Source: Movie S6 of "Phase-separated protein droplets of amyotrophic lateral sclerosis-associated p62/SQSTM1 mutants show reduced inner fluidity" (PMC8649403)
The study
P62 is an adaptor for selective autophagy that also binds KEAP1 in the antioxidant stress response, and it gathers into bodies with ubiquitinated proteins. The authors compare wild-type p62 with missense mutants linked to amyotrophic lateral sclerosis, frontotemporal degeneration or Paget's disease of bone, testing partner binding, NRF2 activation, degradation and the properties of p62-positive structures.

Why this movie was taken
It is one of ten time-lapse movies, one for wild-type and one for each mutant. This one shows the P348L mutant (ALS/FTD-related). According to the text, the cells are p62-deficient Huh-1 cells (human liver cancer line) made to express GFP-tagged p62 with doxycycline for 48 h. Single panel, greyscale; the bright signal is GFP-p62 P348L. No photobleaching here. The printed clock runs from 0 min to 2 h 59 min; the frame interval is not stated. Scale bar 10 µm.

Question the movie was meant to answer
How do the GFP-p62 P348L-positive structures look and behave over time in living cells?

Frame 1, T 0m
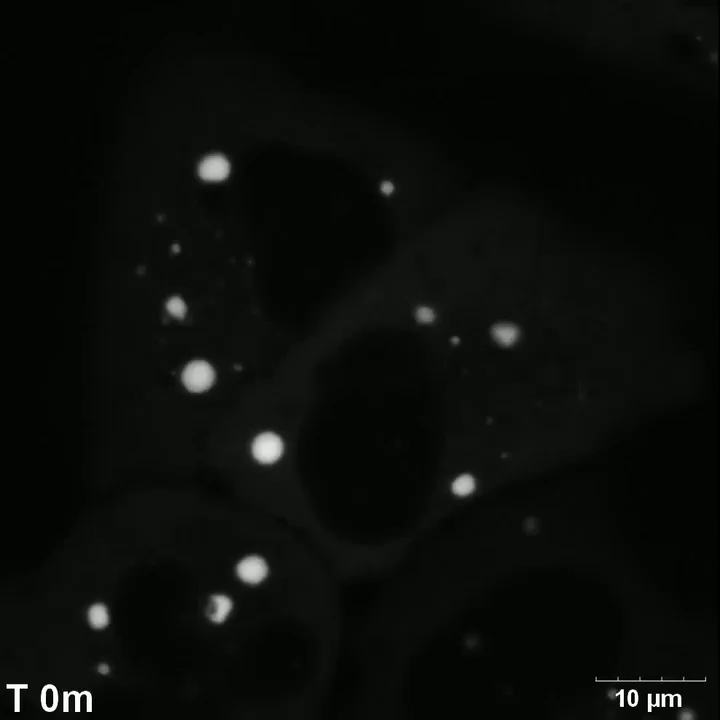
These liver-cancer cells have gathered much of their GFP-p62 P348L into cytoplasmic bodies, while a faint pool remains spread through the cytosol and the nuclei stay dark. From other work, p62 chains itself into filaments through its PB1 domain and binds ubiquitinated proteins through its UBA domain; together they condense into liquid-like, gel-like bodies. LC3-family proteins on forming autophagosomes then bind p62's LIR motif, so bodies, or pieces of them, can be degraded. p62 also captures KEAP1, which frees NRF2 to switch on antioxidant genes. Proline 348 lies in the KEAP1-binding motif, just beyond the LIR, so the mutation could disturb either contact. Since the cells lack their own p62, the bodies are built on the mutant without wild-type help.

After 48 h of expression, each of the clearest cells holds a few bodies, the largest about 3 µm across, alongside submicron puncta. The largest are nearly round, as expected if surface tension shapes a fluid condensate, though roundness alone does not prove fluidity. Others are angular, and one in the lower-left cell encloses a dark cavity that excludes p62, perhaps trapped cytosol or a vesicle. Time will show whether bodies move, fuse, relax or disappear.

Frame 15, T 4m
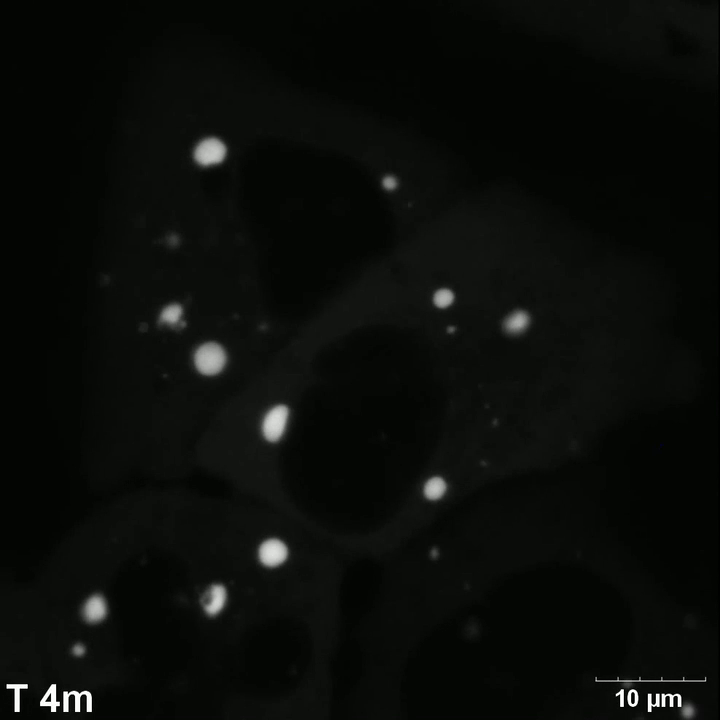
The mutant bodies prove deformable: beside the nucleus of the central cell, a body that was round at 0 min stretches steadily into an oval, about 3.5 by 2 µm by 4 min. The nucleus shifts toward it over the same minutes, and the body's long axis lies roughly along the nuclear edge, so the nucleus is probably squeezing it against the surrounding cytoplasm. A soft, fluid or gel-like condensate would yield this way, though rotation of an already uneven body could contribute. Whether it rounds up again will show if surface tension can restore it.

The other large bodies drift 1–3 µm without merging or vanishing, probably carried by cytoplasmic and nuclear movement. The one on the opposite side of the same nucleus moves inward and becomes rounder. In the upper-left cell, a smaller body turns ragged, with puncta clustered around it; these may be joining, detaching or merely tethered. The cavity-bearing body in the lower-left cell now looks more like a crescent, perhaps as it turns or its cavity opens.

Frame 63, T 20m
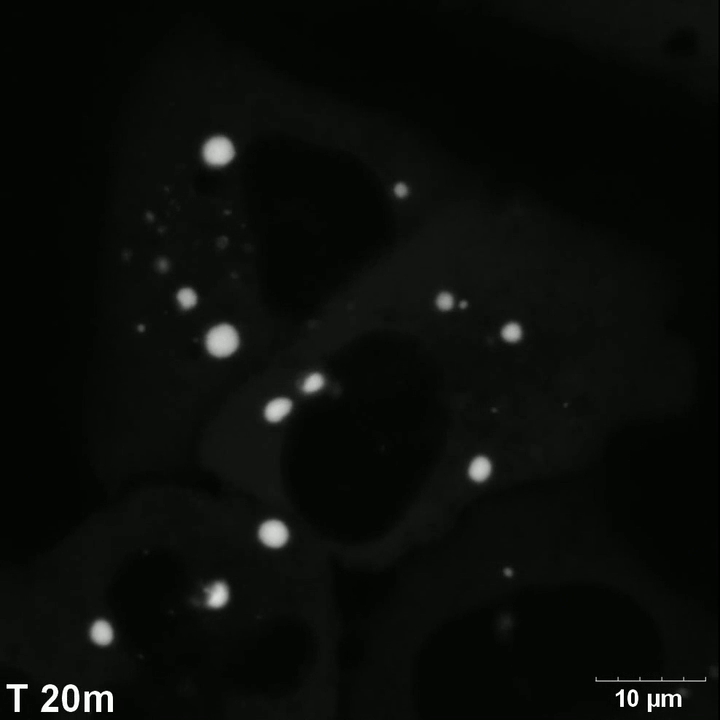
The oval body beside the central nucleus does not round up but divides. It slides along the nuclear edge, shows a groove and a blurred lobe by 9-12 min, is drawn into a rod by 17 min and a dumbbell with a waist at 18-19 min. The neck then breaks at about 19 min, leaving one product briefly as a teardrop that points at the other. At 20 min two oval bodies lie about 4 µm apart, centre to centre, and together they account for most of the parent's estimated volume, so a split fits better than two intact neighbours parting. Opposing pulls, perhaps from motors or moving membranes, with the nucleus squeezing from one side, could stretch a soft condensate until its neck fails; none of these is labelled.

Elsewhere, bodies appear to coalesce and relax. In the lower-left cell, a punctum closes on its larger neighbour until they touch around 12 min; the neighbour is then elongated at 15 min and rounder by 17 min, so they probably fused. The ragged body in the upper-left cell also becomes compact and round, consistent with fluid relaxation. The cavity-bearing body stays irregular, perhaps because it is stiffer or bound to a membrane. The largest bodies persist, with no clear sign of clearance.

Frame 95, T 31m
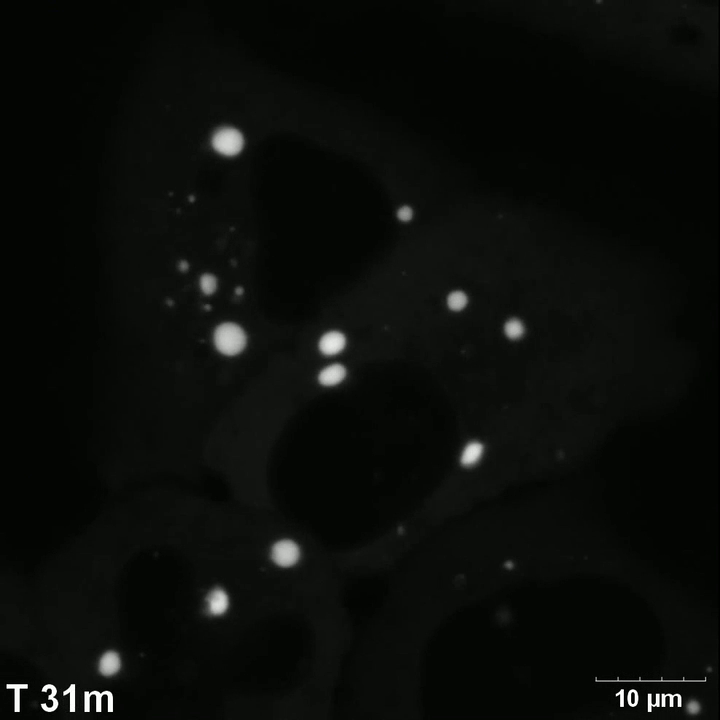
The two daughters of the divided body come back together without re-merging. They close to about 2 µm, centre to centre, from 23 to 24 min, touch or nearly touch on and off until about 30 min, and show a clear gap at 31 min. Both are then in focus, with diameters of about 2.4 and 2.2 µm, and their combined volume is within about 5% of the 2.9 µm parent, which confirms that one body became two. Since they came from the same body, different composition is unlikely to keep them apart; a thin membrane, a difference in depth, or a gel-like surface could.

Fusion does occur elsewhere in this cell. A punctum circling a larger body touches it at 27 min and becomes an attached nub, which shrinks to a point by about 29 min and leaves one round body by 31 min, as surface tension would draw in a fluid partner. Across the nucleus, a body that was nearly round at 25 min becomes oval along the nuclear edge as the nucleus closes on it, which supports squeezing of a soft body here. The largest bodies persist, so clearance is still not evident.

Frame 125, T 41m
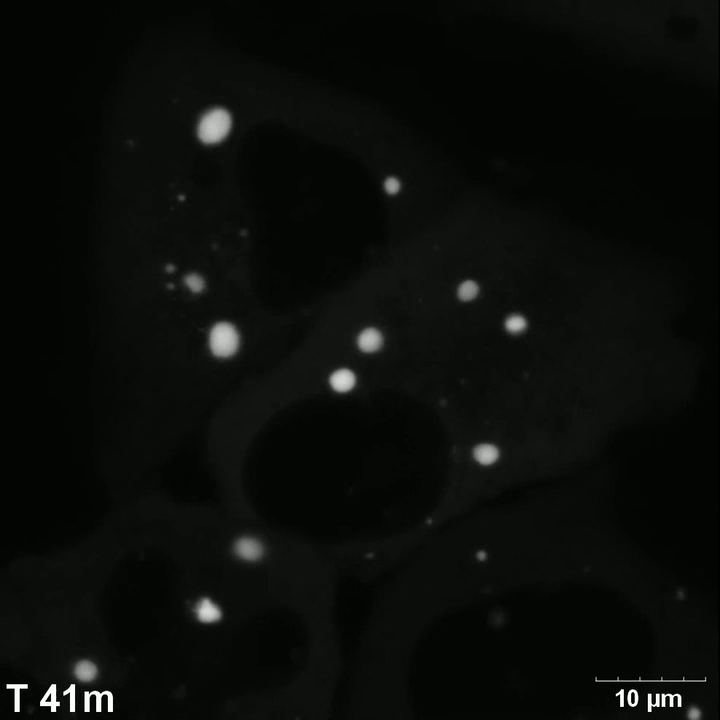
Surface tension now appears to restore a deformed mutant body. The body squeezed along the far edge of the central nucleus elongates further, kinks at about 36 min and becomes a two-lobed dumbbell by 37 min. It is a single oval by 39 min and nearly round at 41 min, as more cytoplasm opens between it and the nucleus. Recovery within about 4 min points to a viscous, liquid-like interior, the mutant still condensing without wild-type p62. Its final size is close to its starting size, which suits reshaping better than gaining a large partner, although fusion of two overlapping bodies is possible.

On the other side of the nucleus, the unmerged neighbours nearly touch at 32 min, part to about 7 µm by 36 min and return to about 4.5 µm. Both are rounder apart, so they behave as separate deformable bodies, moved by cytoplasmic or motor forces.

The cavity-bearing body stays lobed, so the bodies probably differ in stiffness or attachments. A neighbouring large body dims and blurs, more likely leaving focus than dissolving.

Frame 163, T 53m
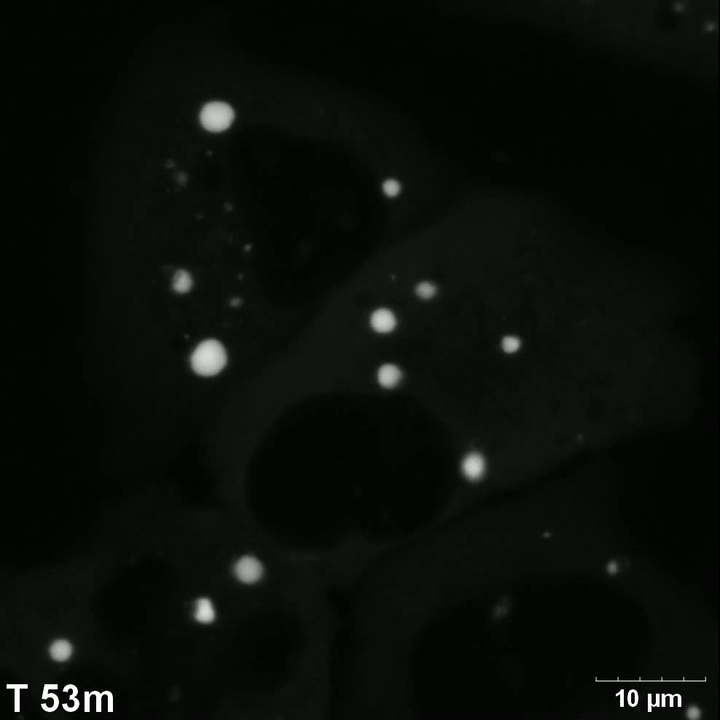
The mutant bodies go through another cycle of deformation and recovery, which strengthens the case for a fluid or soft interior. The body against the central nucleus becomes lopsided at about 45 min, stretches along the nuclear edge by 49 min, and is nearly round again at 53 min, after sliding a few micrometres along that edge. Its neighbour stays separate. A third body from the same cell drifts in to within about 5 µm of that neighbour, so transport gathers bodies without making them merge.

Small puncta may be feeding larger bodies. The puncta beside the upper-left cell's ragged body dwindle and are no longer distinct by 52 min, as that body grows brighter and lobed, though a focus change could contribute. The body at the far nuclear edge gains a nub at 45 min and a faint tail at 49–51 min, which looks like a dim punctum docked beside it.

The lower-left body that dimmed sharpens again, so it had left focus rather than dissolved. The cavity-bearing body remains lobed.

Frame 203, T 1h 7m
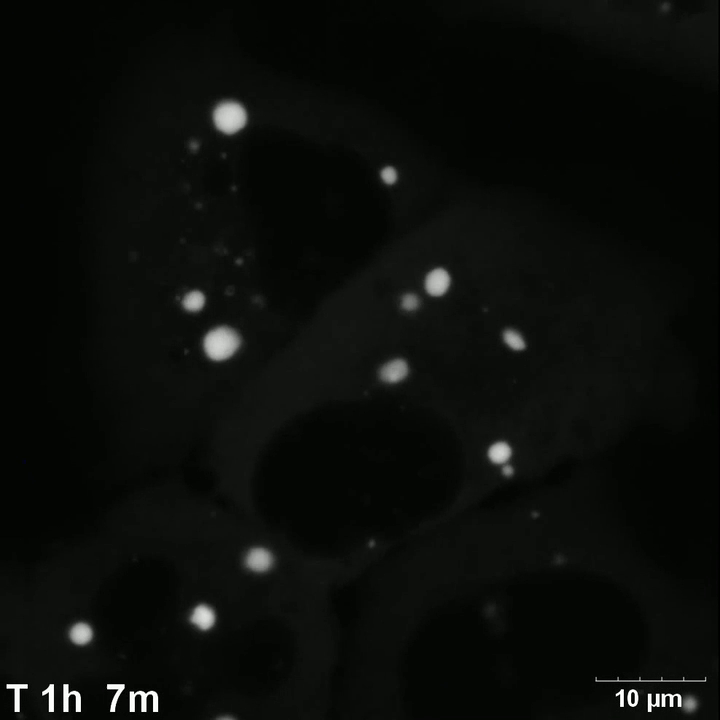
Encounters between these mutant bodies still end without fusion. In the central cell, three bodies line up around 1h 0m, and then the middle one passes its smaller, dimmer neighbour. They are in apparent contact at 1h 4m, yet at 1h 7m they are separate, about 3 µm apart centre to centre, with their order reversed. The dimness suggests they lay at different depths, so contact may have been only apparent; a slow-merging surface or intervening membrane is also possible.

Deformation does not require pressure from the nucleus. A small body out in this cell's cytoplasm stretches into an oval by 1h 7m, probably under local cytoskeletal or membrane forces. The body nearest the nucleus turns angular, rounds up by 1h 4m, then becomes oval again.

The far-edge body drifts off the nuclear edge with a punctum circling but not entering it, perhaps tethered. The formerly cavity-bearing body is now more compact, which weakens the idea that it is permanently stiff. The large bodies persist, with no visible clearance.

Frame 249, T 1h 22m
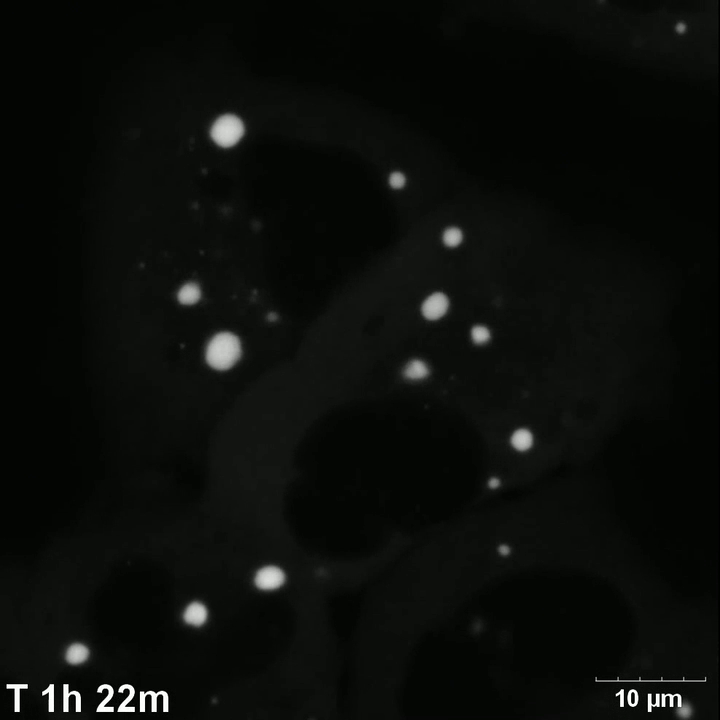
The bodies in the central cell keep meeting without merging. The dim body passes around its larger neighbour by 1h 12m, then moves about 6 µm away toward the cell edge, ending bright, round and sharp at 1h 22m. Its dimness therefore mostly reflected depth, so its earlier "contact" was probably overlap rather than resistance to fusion. The far-edge body's likely punctum leaves, returns at 1h 15m and ends nearly 5 µm away, which argues against a short, fixed tether.

The nucleus itself deforms: a notch appears by 1h 12m and deepens until it sets off a lobe, probably as cytoskeletal forces fold the envelope, though a lobe at another depth could be entering view. The body nearest the nucleus becomes more angular and does not round up, so recovery is not uniform; attachments or continuing forces could oppose surface tension.

In the lower-right cell, two puncta converge and one brighter punctum remains from 1h 17m, a possible fusion, although focus could hide the second. The large bodies show no clearance.

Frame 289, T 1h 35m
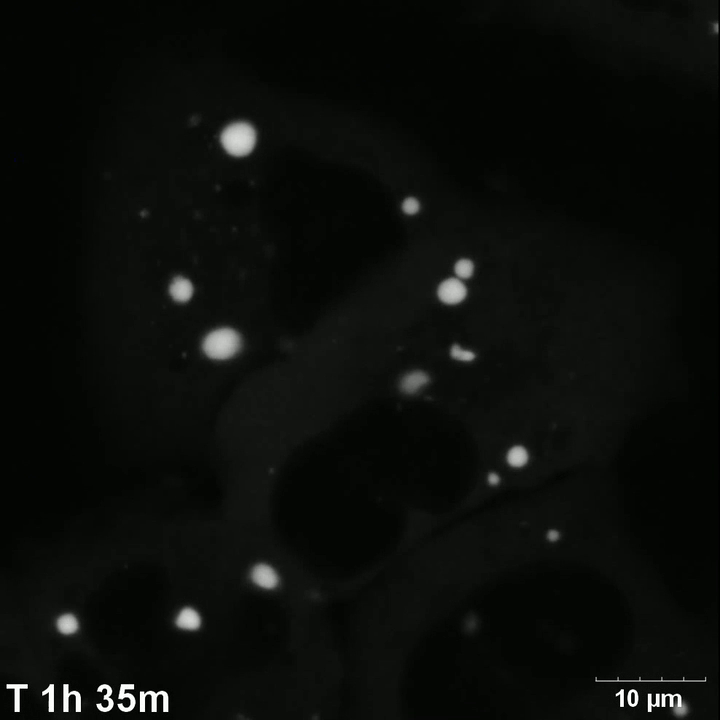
Two mutant bodies in the central cell meet repeatedly without fusing. The body that had moved toward the cell edge returns, overlaps its larger neighbour at 1h 31m while out of focus, and swings back to about 4 µm away, centre to centre, at 1h 32m. From about 1h 33m the two abut and shift around each other, yet stay two sharp, round bodies at 1h 35m. With both near focus, simple overlap is less likely than in the earlier encounters, so an intervening membrane, a surface coat or slow exchange of p62 at the interface is plausible, though this contact is only minutes old.

Close by, a smaller body that was round at 1h 22m becomes a rod by 1h 33m and a bent, two-lobed piece at 1h 35m. Pulling or membrane wrapping could do this; piecemeal autophagy is possible, but no membrane is labelled. The body nearest the nucleus is crossed by a dark cleft at about 1h 27m, then blurs.

In the upper-left cell, a body gains a nub and then a dent before compacting again, consistent with a docked punctum. The first notch in the central nucleus opens out by 1h 35m while another deepens on the opposite edge, so its folding shifts rather than staying fixed.

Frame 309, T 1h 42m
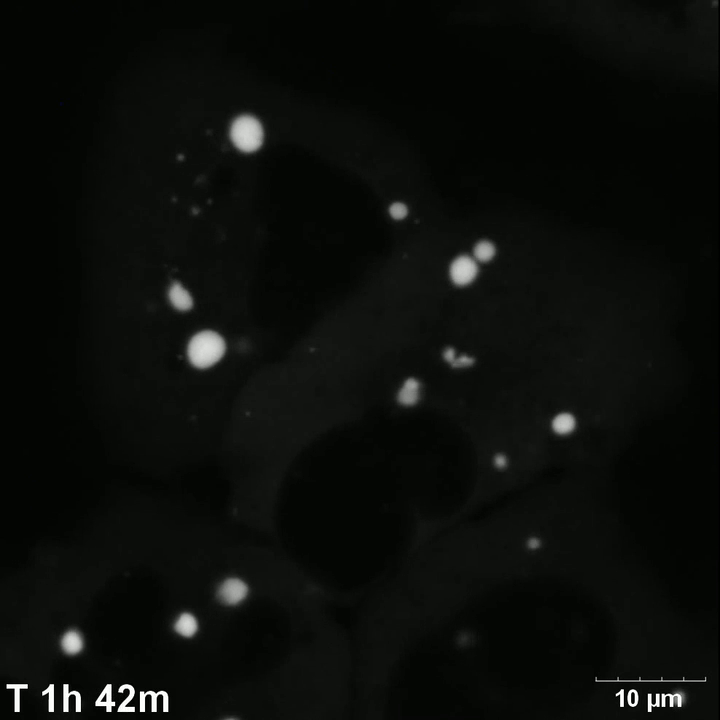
The smallest deformed body in the central cell is being remodelled rather than recovering. It bends into a V by 1h 38m and by 1h 42m is a chain of small lobes joined by thin necks. Surface tension should round a small droplet faster than a large one, so something probably holds or pulls it, or it has stiffened. In other work, isolation membranes can wet p62 droplets and pinch off portions, which would fit this shape, but the lobes remain close together and no loss is visible. The body nearest the nucleus also becomes two-lobed by 1h 41m, from deformation or a partner entering focus.

The abutting pair moves about 2 µm together, still unmerged apart from a brief gap at 1h 42m, which suggests a shared environment or weak adhesion between them. A third round body travels about 5 µm away from the nucleus.

The upper-left cell gives the clearest sign of pulling. One body is drawn into a teardrop by 1h 39m and a spindle with fine tails at both ends by 1h 40m, then shortens to an oval. Filaments or membranes attached at opposite poles would give this shape. Its larger neighbour rounds up, stretches briefly and rounds again, so neighbouring bodies probably experience different local forces.

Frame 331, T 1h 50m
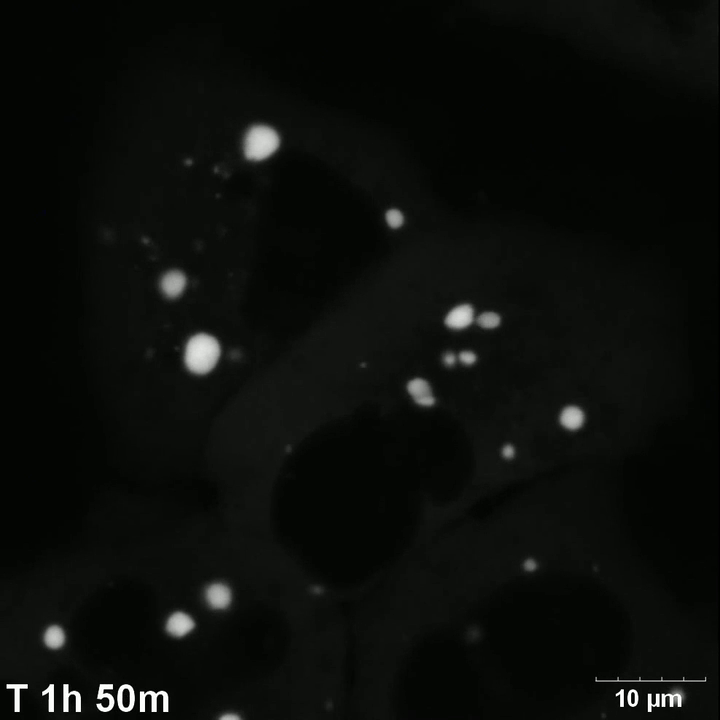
The deformed small body in the central cell comes apart, the second clear division of a mutant body after the one at about 19 min. Its chain of lobes resolves into two pieces, clearly separate by 1h 46m, which become more compact but stay about 1.7 µm apart, centre to centre. Together the pieces hold about as much GFP signal as the parent did, so division has not cost p62 and is not yet degradation. Once the neck breaks, surface tension can round each piece, so the material probably had not hardened. Membrane wrapping or motor pulling could have cut it.

The neighbouring pair parts at about 1h 43m, abuts again from 1h 44m while travelling 4–6 µm toward the nucleus and rotating, and opens a narrow gap by 1h 50m. Repeated contacts, each lasting minutes, without fusion argue for a barrier or weak adhesion. The body nearest the nucleus now shows a dark seam but no gain in signal, so a cleft or trapped material within one body fits at least as well as two apposed bodies.

In the upper-left cell, the teardrop rounds up, while a faint ring appears among the puncta, possibly p62 on a vesicle.

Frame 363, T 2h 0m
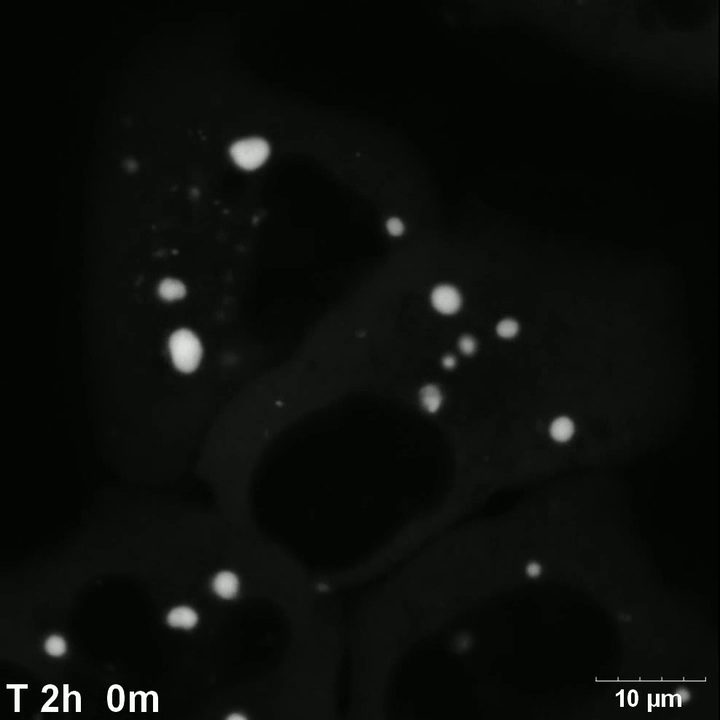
The pair in the central cell that had touched on and off since 1h 33m separates for good in this interval, ending about 6 µm apart, centre to centre. The larger body rounds up once free, so its surface still relaxes even though repeated contact did not make the two coalesce.

Fusion with a punctum is again well resolved. A punctum approaches a round body away from the nucleus and touches it by 1h 53m. The body carries a nub at 1h 55m, and from about 1h 58m only one round body remains. So small a partner would barely enlarge it, although passage out of focus remains possible. P348L bodies therefore probably can fuse, making weak adhesion or a barrier likelier for the unmerged pair.

The divided pieces nearly touch at 1h 51m to 1h 52m but do not rejoin; they then round up and persist, separating slightly. The body nearest the nucleus becomes more compact but mottled with dark gaps, suggesting clustered units or trapped material excluding p62, rather than a uniform droplet.

The nuclear notch disappears from about 1h 55m, as its lobe unfolds or leaves the focal plane. Clearance is still not evident.

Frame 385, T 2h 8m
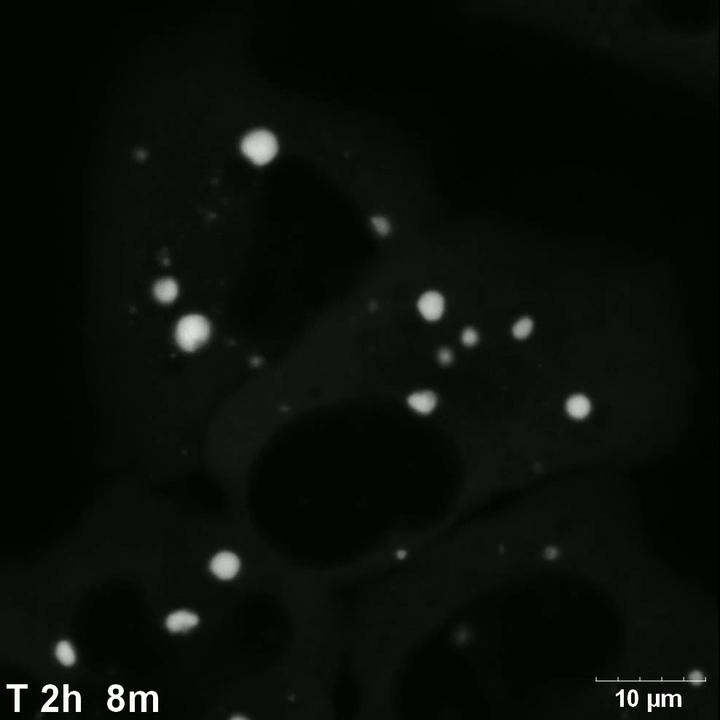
Surface tension is winning in the upper-left cell, where three mutant bodies become rounder over the same interval. The body capping the nucleus gives the clearest sequence: it stretches, becomes bean-shaped at 2h 2m to 2h 4m, then rounds up by 2h 8m. Such recovery in about 4 minutes, in a body over 3 µm across, supports a viscous but still fluid interior. The bean shape could be a pull by a membrane or the cytoskeleton, or a small partner merging. Nearby puncta become less distinct, through absorption or a change of focus.

The mottled body beside the central nucleus shows a dim lobe on a brighter one at 2h 4m, then becomes compact and more uniform before broadening along the nuclear edge by 2h 8m. Its units may be coalescing, although rotation could hide the gaps.

A punctum apparently travels about 8 µm along the thin cytoplasmic rim beneath that nucleus, with slow net progress. The divided pieces persist about 3 µm apart, and the large bodies still show no clearance.

